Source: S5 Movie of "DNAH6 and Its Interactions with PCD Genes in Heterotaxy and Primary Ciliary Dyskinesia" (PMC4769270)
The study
The authors study the dynein gene DNAH6 in heterotaxy (abnormal left-right organ placement) and primary ciliary dyskinesia, using patient sequencing and gene knockdown in zebrafish embryos and in human and mouse airway epithelia.

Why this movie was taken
To combine Dnah6 knockdown with different Dnai1 genotypes. Mouse tracheal epithelium was cultured, transfected with Dnah6 siRNA where indicated, and put in suspension to regrow cilia; filming is done after about 7 days in suspension. Greyscale transmitted-light video, no fluorescent marker. Labels use older names: Dnaic1 = Dnai1, Dnahc6 = Dnah6. Eight panels. Left column, top to bottom: Dnai1 +/+ no siRNA; +/+ 30 nM; +/+ 50 nM; -/- (no siRNA label). Right column: +/- no siRNA; +/- 30 nM; +/- 30 nM (second example); -/- (no siRNA label). Captured at 200 fps (5 ms per frame), played at 30 fps (15% of real speed). No printed clock. Scale bar 10 µm.

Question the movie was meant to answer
How do the amount of cilia and their motion compare between Dnai1 genotypes and Dnah6 siRNA doses?

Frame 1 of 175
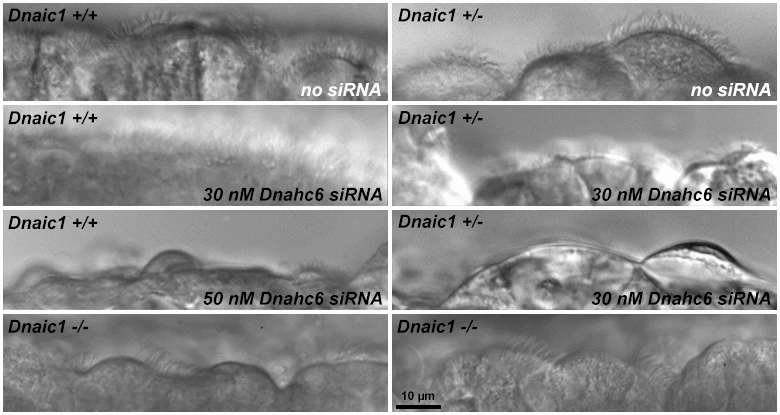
Multiciliated cells of the mouse trachea normally carry hundreds of motile cilia on their apical surface, whose coordinated strokes move mucus. Each cilium is a microtubule axoneme bent by dynein arms: Dnai1 is an intermediate chain of the outer arms, which supply much of the power and beat frequency, while Dnah6 is a heavy chain thought to belong to the inner arms, which shape the bend. Because these cells regrew their cilia in suspension after siRNA transfection, the experiment can reveal failed cilium formation as well as faulty beating, and whether losing one Dnai1 copy makes cells more sensitive to Dnah6 loss.

Already, cilia cover differs. Untreated +/+ and +/- cells bear dense fringes, and +/+ cells at 30 nM keep a long, though defocused, one. At 50 nM, +/+ cells are largely bare, with a few faint tufts. The +/- cells at 30 nM range from patchy, blurred cilia to smooth domes with no clear cilia, which hints at a dose and genotype effect, although a few fields cannot establish it and non-ciliated cells could look the same. The -/- cells still carry cilia, so Dnai1 is not required to build them. Beating cannot be judged from one frame.

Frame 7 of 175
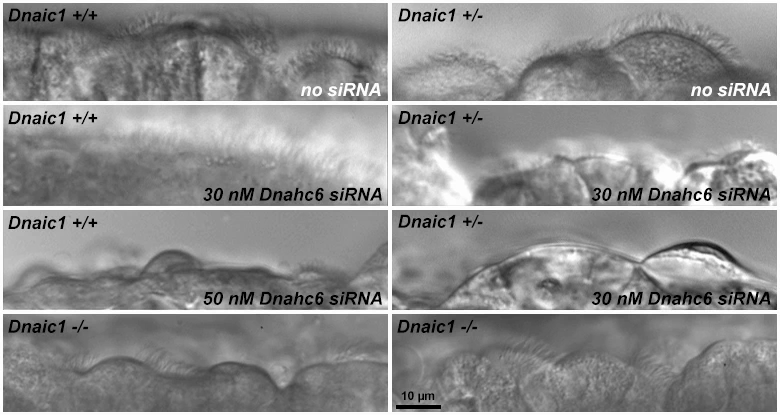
Within 30 ms, the axonemes of untreated +/+ and +/- cells are already bending: the cilia on the +/- domes change lean and tip arrangement from one 5 ms frame to the next while the cell bodies stay still, so dynein-driven beating rather than drift explains it. One Dnai1 copy therefore suffices for active motion here. Healthy mouse tracheal cilia typically beat at roughly 10-20 Hz, so this interval probably covers only a third to a half of a stroke, too little to measure frequency or waveform.

The long fringe of +/+ cells at 30 nM also rearranges, as does the blurred ciliary haze on the patchy +/- cells at 30 nM, so cilia remaining after this dose can probably still move. The -/- cilia hold nearly the same slanted postures, as expected if lost outer arms leave too little force to bend the axoneme, though slow movement would be missed. The sparse 50 nM tufts and smooth +/- domes show no clear change.

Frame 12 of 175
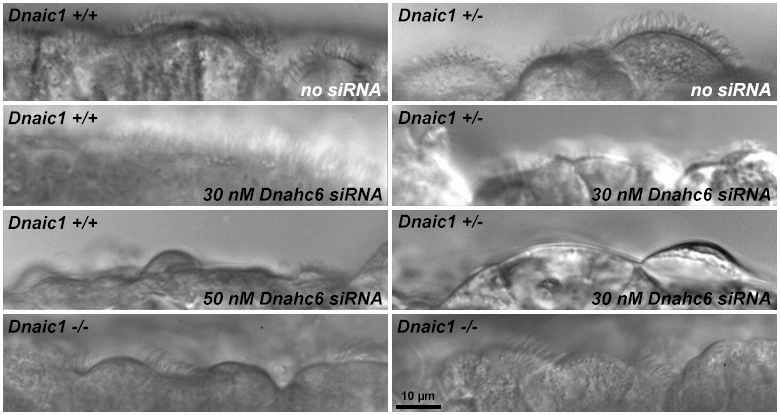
The cilia of the untreated +/- cells are partway through a stroke: over these 25 ms the fringe on the large dome shifts from a fine, overlapping slant to more upright, separated shafts, while the membrane beneath holds its shape. Cilia standing within about a micron of each other tend to move together, but those a few microns apart do not. Hydrodynamic coupling here therefore seems short-ranged, even though shared basal-body orientation probably gives the cilia a common beat axis; overlap in depth could hide some order. Dynein arms on one side of each axoneme are probably sliding the microtubule doublets, with the anchored base turning that sliding into bending. Whether this is the effective or recovery stroke cannot be told without a full cycle. Untreated +/+ tufts also change lean, and the blurred shafts of +/+ cells at 30 nM shift along the fringe, so their motility persists, although defocus hides the waveform.

The patchy +/- cells at 30 nM also keep moving, mostly as local flicker in their ciliary haze and tufts. The -/- cilia keep their slant, strengthening the case that they lack effective beating. The 50 nM tufts and the smooth 30 nM +/- domes show no beating; on those domes there are no visible cilia to test.

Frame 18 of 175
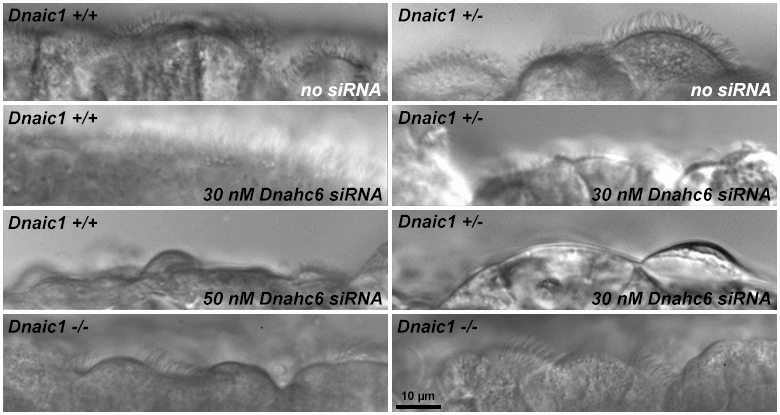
In the patchy +/- cells at 30 nM, one separate cilium, or a thin bundle of a few, starts a stroke that can be followed individually. It lies low along the apical surface at first, then swings upright within the last 10-15 ms. Its axoneme therefore still converts dynein-driven sliding into a large, fast bend, so this dose in a cell with one Dnai1 copy has not abolished motility.

The cilia of untreated +/- cells also keep bending: on the crest of the large dome, neighbouring shafts come to lean toward one another until some tips meet over gaps, while the apical membrane keeps its contour. Each axoneme probably bends on its own timing, and the arched look comes at least partly from overlapping shafts, so the curvature set by individual axonemes cannot be read here.

In +/+ cells at 30 nM the shafts keep shifting, so the remaining cilia still generate force. Knockdown may be incomplete, or other inner-arm dyneins may compensate; defocus prevents judging bend shape.

About 85 ms have now passed, roughly one to two cycles at typical rates, yet the -/- cilia hold the same posture. A pause within a stroke is therefore less likely, and a lack of effective beating more so. The 50 nM tufts remain still and the smooth +/- domes bare.

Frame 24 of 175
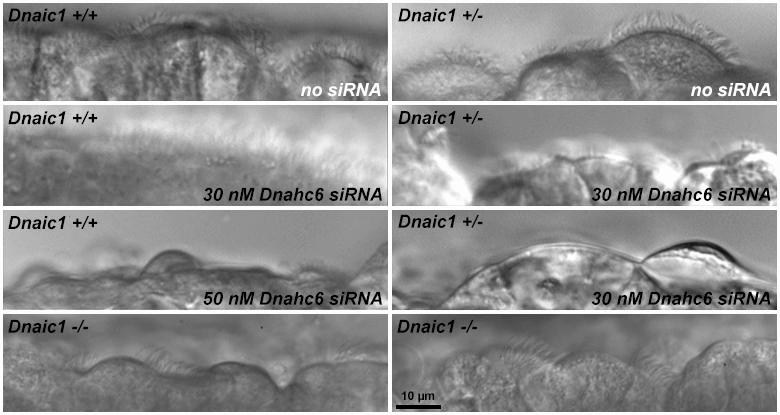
In the untreated +/- cells, the cilia keep beating, but not all in step. On the smaller cell beside the large domes, a fine, even fringe opens over the last 10-15 ms into separated tips, some appearing to cross. Neighbouring axonemes are probably at slightly different points in their strokes, as expected when each cilium runs its own dynein cycle and is only loosely coupled to the others through fluid; cilia overlapping in depth could exaggerate the crossing. On this cell shared motion fades within about 2 µm, an even shorter reach than on the large dome.

In the patchy +/- cells at 30 nM, the separate cilium completes its upward swing by about 20 ms into the interval and then stays raised, so the fast bend gives way to a held posture rather than an immediate return.

Untreated +/+ tufts still shift their lean, and the blurred shafts of +/+ cells at 30 nM still change slant, so force generation continues in both.

The -/- cilia remain slanted and still after about 115 ms. With no Dnah6 siRNA indicated, their inner arms may be largely intact, yet evidently cannot drive visible beating alone. The 50 nM tufts remain still and the smooth +/- domes bare.

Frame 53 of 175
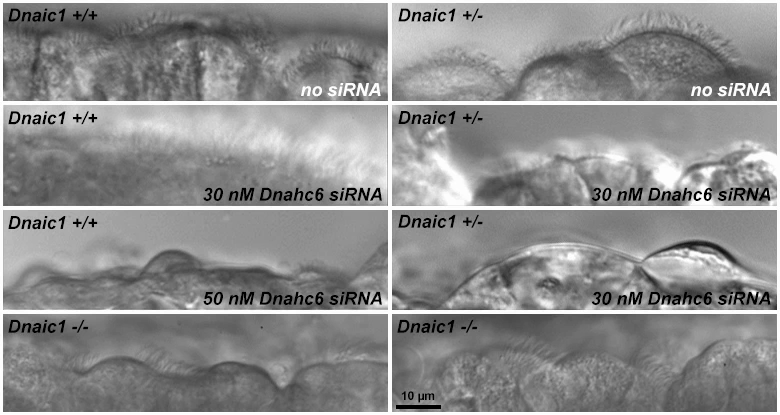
The ciliary state of each culture holds steady over another 145 ms, with the untreated +/+ and +/- cells still cycling their dynein arms. Their fringes keep shifting in lean and tip spacing but stay dense and anchored on unmoving cell surfaces, which suggests sustained beating. The fringe of +/+ cells at 30 nM also keeps changing slant.

The patchy +/- cells at 30 nM beat too. Their separate cilium stays raised for roughly 110 ms, folds back within about 25 ms, and then lies low along the apical surface. This full excursion, with quick swings between long holds, shows that the remaining dyneins can still reverse the bend, though one cilium cannot show whether its timing is abnormal. Nearby tufts and haze flicker as well.

The -/- cilia hold their slant throughout. About 260 ms have now passed, roughly two to three of the cycles seen in the untreated +/- fringes, so an ordinary beat should have shown.

The 50 nM cells remain sparsely ciliated and the smooth 30 nM +/- domes bare. Cilia form over hours to days, so these differences probably arose during regrowth. Dnah6 knockdown may therefore limit cilium formation or maintenance, whereas Dnai1 loss leaves cilia built but still; non-ciliated cells in these few fields remain an alternative.

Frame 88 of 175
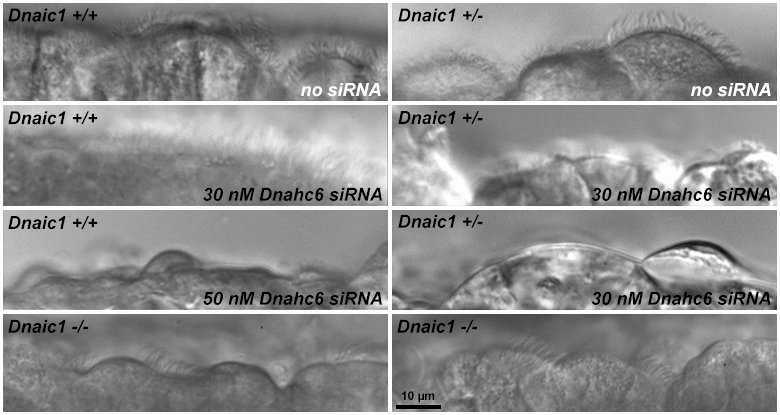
The untreated +/- cells keep their cilia beating at a steady pace, but the pace differs between cells. Cilia on the smaller cell repeat their motion about every 120 ms, near 8 Hz, whereas those on the cell between it and the large dome repeat about every 80 ms, near 12 Hz. Each cell probably sets its own rate through its ATP, calcium and pH. These values sit at or below the median of about 15 Hz reported for mouse trachea (PMC7590254), perhaps because of temperature or culture conditions; they cannot reveal a mild effect of losing a Dnai1 copy.

In the patchy +/- cells at 30 nM, the separate cilium rises again about 215 ms after its first rise, and starts to fold back at the end of this interval. It thus beats at about 4.5 Hz, roughly half the slower untreated +/- rate. Weakened dynein drive could cause this, but a sick cell or a tethered cilium could too.

Untreated +/+ tufts still change lean, and the defocused shafts of +/+ cells at 30 nM still shift. The -/- cilia hold their slant at about 435 ms, some four to five untreated +/- cycles, which speaks against ordinary beating. The short 50 nM tufts also stay put, suggesting that those few cilia are immotile or too weakly driven to resolve. The smooth +/- domes remain bare.

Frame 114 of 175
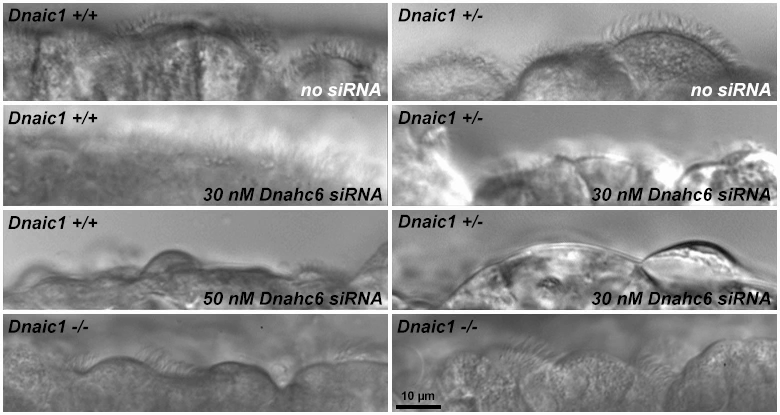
The untreated +/- cells go through more beats. On the smaller cell the cilia repeat at about 8 Hz, so this 130 ms holds roughly one cycle, and tips rise and settle at different moments along the fringe rather than as one sheet. Repeated cycling at a similar pace implies that dynein activity keeps switching between opposite sides of the axoneme, with ATP supply probably not limiting.

The separate cilium of the patchy +/- cells at 30 nM lies low for the first 75 ms, then swings up again, about 225 ms after its previous rise. Its rhythm is therefore regular as well as slow, which points to a working bend-reversal mechanism rather than random jerks. A neighbouring tuft in the same culture flickers at about 9 Hz, so slowness is not shared by every cilium there.

Untreated +/+ tufts and the defocused shafts of +/+ cells at 30 nM also keep changing lean, so their motility is sustained.

The -/- cilia still hold their slant at about 565 ms, probably their passive resting shape, set by axonemal stiffness and basal anchoring. The sparse 50 nM tufts remain still and the smooth +/- domes bare, so neither state looks like a brief pause in beating.

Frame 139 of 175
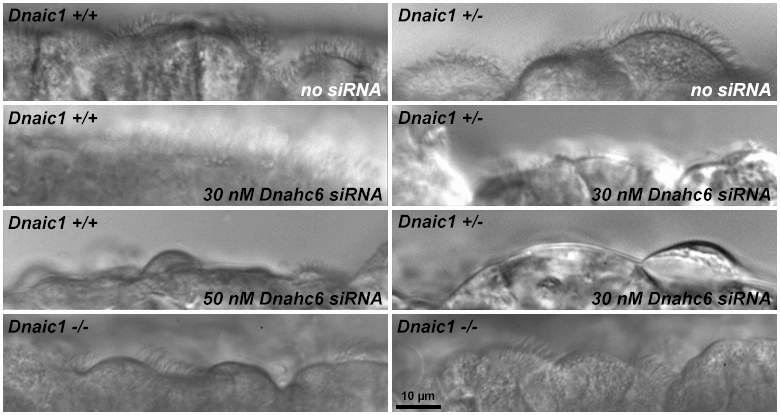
The ciliary state of each culture is unchanged over this 125 ms: no cell visibly gains or sheds cilia, and dynein-driven bending continues in the same cells as before. On the smaller untreated +/- cell, tips stand separated for the first half, settle into a lower layer about 100 ms in, and begin to lift again at the end, consistent with its 8 Hz rhythm. The adjoining cell keeps its faster beat of about 12 Hz, so one Dnai1 copy supports rates from about 8 to 12 Hz in this field.

The separate cilium of the patchy +/- cells at 30 nM stays raised for the first 85 ms and then folds back, as it did in each earlier cycle. Its raised phase again lasts more than 100 ms, about as long as a whole beat of the smaller untreated +/- cell.

Untreated +/+ fringes keep changing lean, and +/+ cells at 30 nM keep shifting their slanted shafts, so their remaining dyneins generate force, though defocus hides stroke quality.

The -/- cilia hold their slant at about 690 ms, consistent with assembled axonemes lacking effective outer-arm power. The 50 nM tufts remain sparse and still, and the smooth +/- domes bare.

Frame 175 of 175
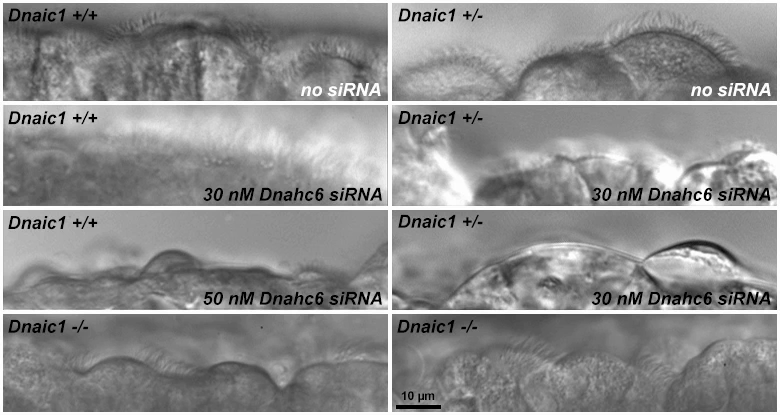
The untreated +/+ and +/- cells are still beating in the final 180 ms, so their dyneins keep power and reversal going to the end. The +/- cells still beat at about 8 to 12 Hz, each cell at its own rate, and the fringe of +/+ cells at 30 nM keeps shifting its slant. In the patchy +/- cells at 30 nM, the separate cilium rises for the fourth time, about 225 ms after the third, and is still raised at the end; nearby tufts and haze continue to move. Dnah6 knockdown in cells with one Dnai1 copy has thus left some cilia beating, at least one of them slowly.

The -/- cilia hold their slant at about 870 ms, roughly seven to eleven untreated +/- cycles, so a normal beat is effectively excluded: these axonemes are built but not driven. The 50 nM tufts stay sparse and still, and the smooth +/- domes show no resolvable cilia.

Together, Dnai1 loss mainly blocks motion, whereas stronger Dnah6 knockdown probably limits cilium formation or maintenance and also leaves the few remaining 50 nM cilia still. The sparser +/- cells at 30 nM, compared with +/+ at that dose, hint at a genetic interaction, but a few fields without measured knockdown cannot prove it.

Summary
Tracheal multiciliated cells move fluid when axonemal dyneins slide microtubule doublets and basal anchoring converts the sliding into bending. Outer arms, which need Dnai1, supply much of the power; Dnah6 belongs to the inner arms of respiratory cilia (PMC11274998), which are thought to shape the bend. Over about 870 ms, untreated +/+ and +/- cells kept dense cilia that beat from the first 30 ms to the end. Neighbouring +/- cells beat at different rates, about 8 and 12 Hz, and one +/+ tuft reached about 17 Hz; shared motion reached only a few microns at most. +/+ cells at 30 nM kept a long, defocused fringe moving at roughly 7-13 Hz. The -/- cells kept cilia that held one slant throughout, so their axonemes were built but not visibly driven. +/+ cells at 50 nM bore only sparse, still tufts. +/- cells at 30 nM ranged from bare domes to patches that still beat, including one separate cilium that swung up and folded back regularly at about 4.5 Hz. Cilia cover did not change during filming, so these differences probably arose during regrowth.

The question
The movie answers this partly. Untreated +/+ and +/- cells look similarly ciliated and motile, whereas -/- cells are ciliated but immobile (compare frames 1, 12, 53, 114 and 175). In +/+ cells, cilia remain long and moving at 30 nM but are sparse and still at 50 nM, which suggests a dose effect. The +/- cells at 30 nM have fewer visible cilia than +/+ cells at that dose, which hints that one lost Dnai1 copy sensitises them to Dnah6 knockdown. A companion movie points the same way: at 30 nM, Dnah5 +/- cells bear only sparse, still cilia while +/+ cells keep beating ones. Single fields, defocus, unmeasured knockdown and possible non-ciliated cells prevent proof. Subtle changes in stroke shape cannot be judged. The kymograph crosses a bare dome, so it shows no ciliary beat.

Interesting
1. The immotile -/- cilia share a similar slant within each tuft. Basal bodies may acquire a common orientation without beating, although passive stiffness or residual fluid flow could also align cilia. The slant is clear, but its cause is uncertain. Basal-foot orientation could be mapped by electron microscopy in -/- and +/+ cells.

2. The bare +/- cells at 30 nM form smooth, bulging apical domes. They may be multiciliated cells that failed to make or keep cilia, secretory cells, or swollen, unhealthy cells. I am confident only that no cilia are resolved. Staining for FOXJ1, centrin and acetylated tubulin, plus a viability dye, would separate these options.

3. In the patchy +/- field at 30 nM, the separate cilium stays up for more than 100 ms, lies low for about 60 ms, and switches quickly between the two, while nearby cilia flicker at about 6 to 13 Hz. Its slow rhythm is clear; its cause is not. Uneven siRNA uptake could leave some cilia with too little Dnah6 to reverse the bend promptly, or a tethered cilium or failing cell could do the same. A fluorescently tagged siRNA, single-cell Dnah6 measurements, beat rates from many cilia, a second siRNA and rescue with siRNA-resistant Dnah6 would test this.

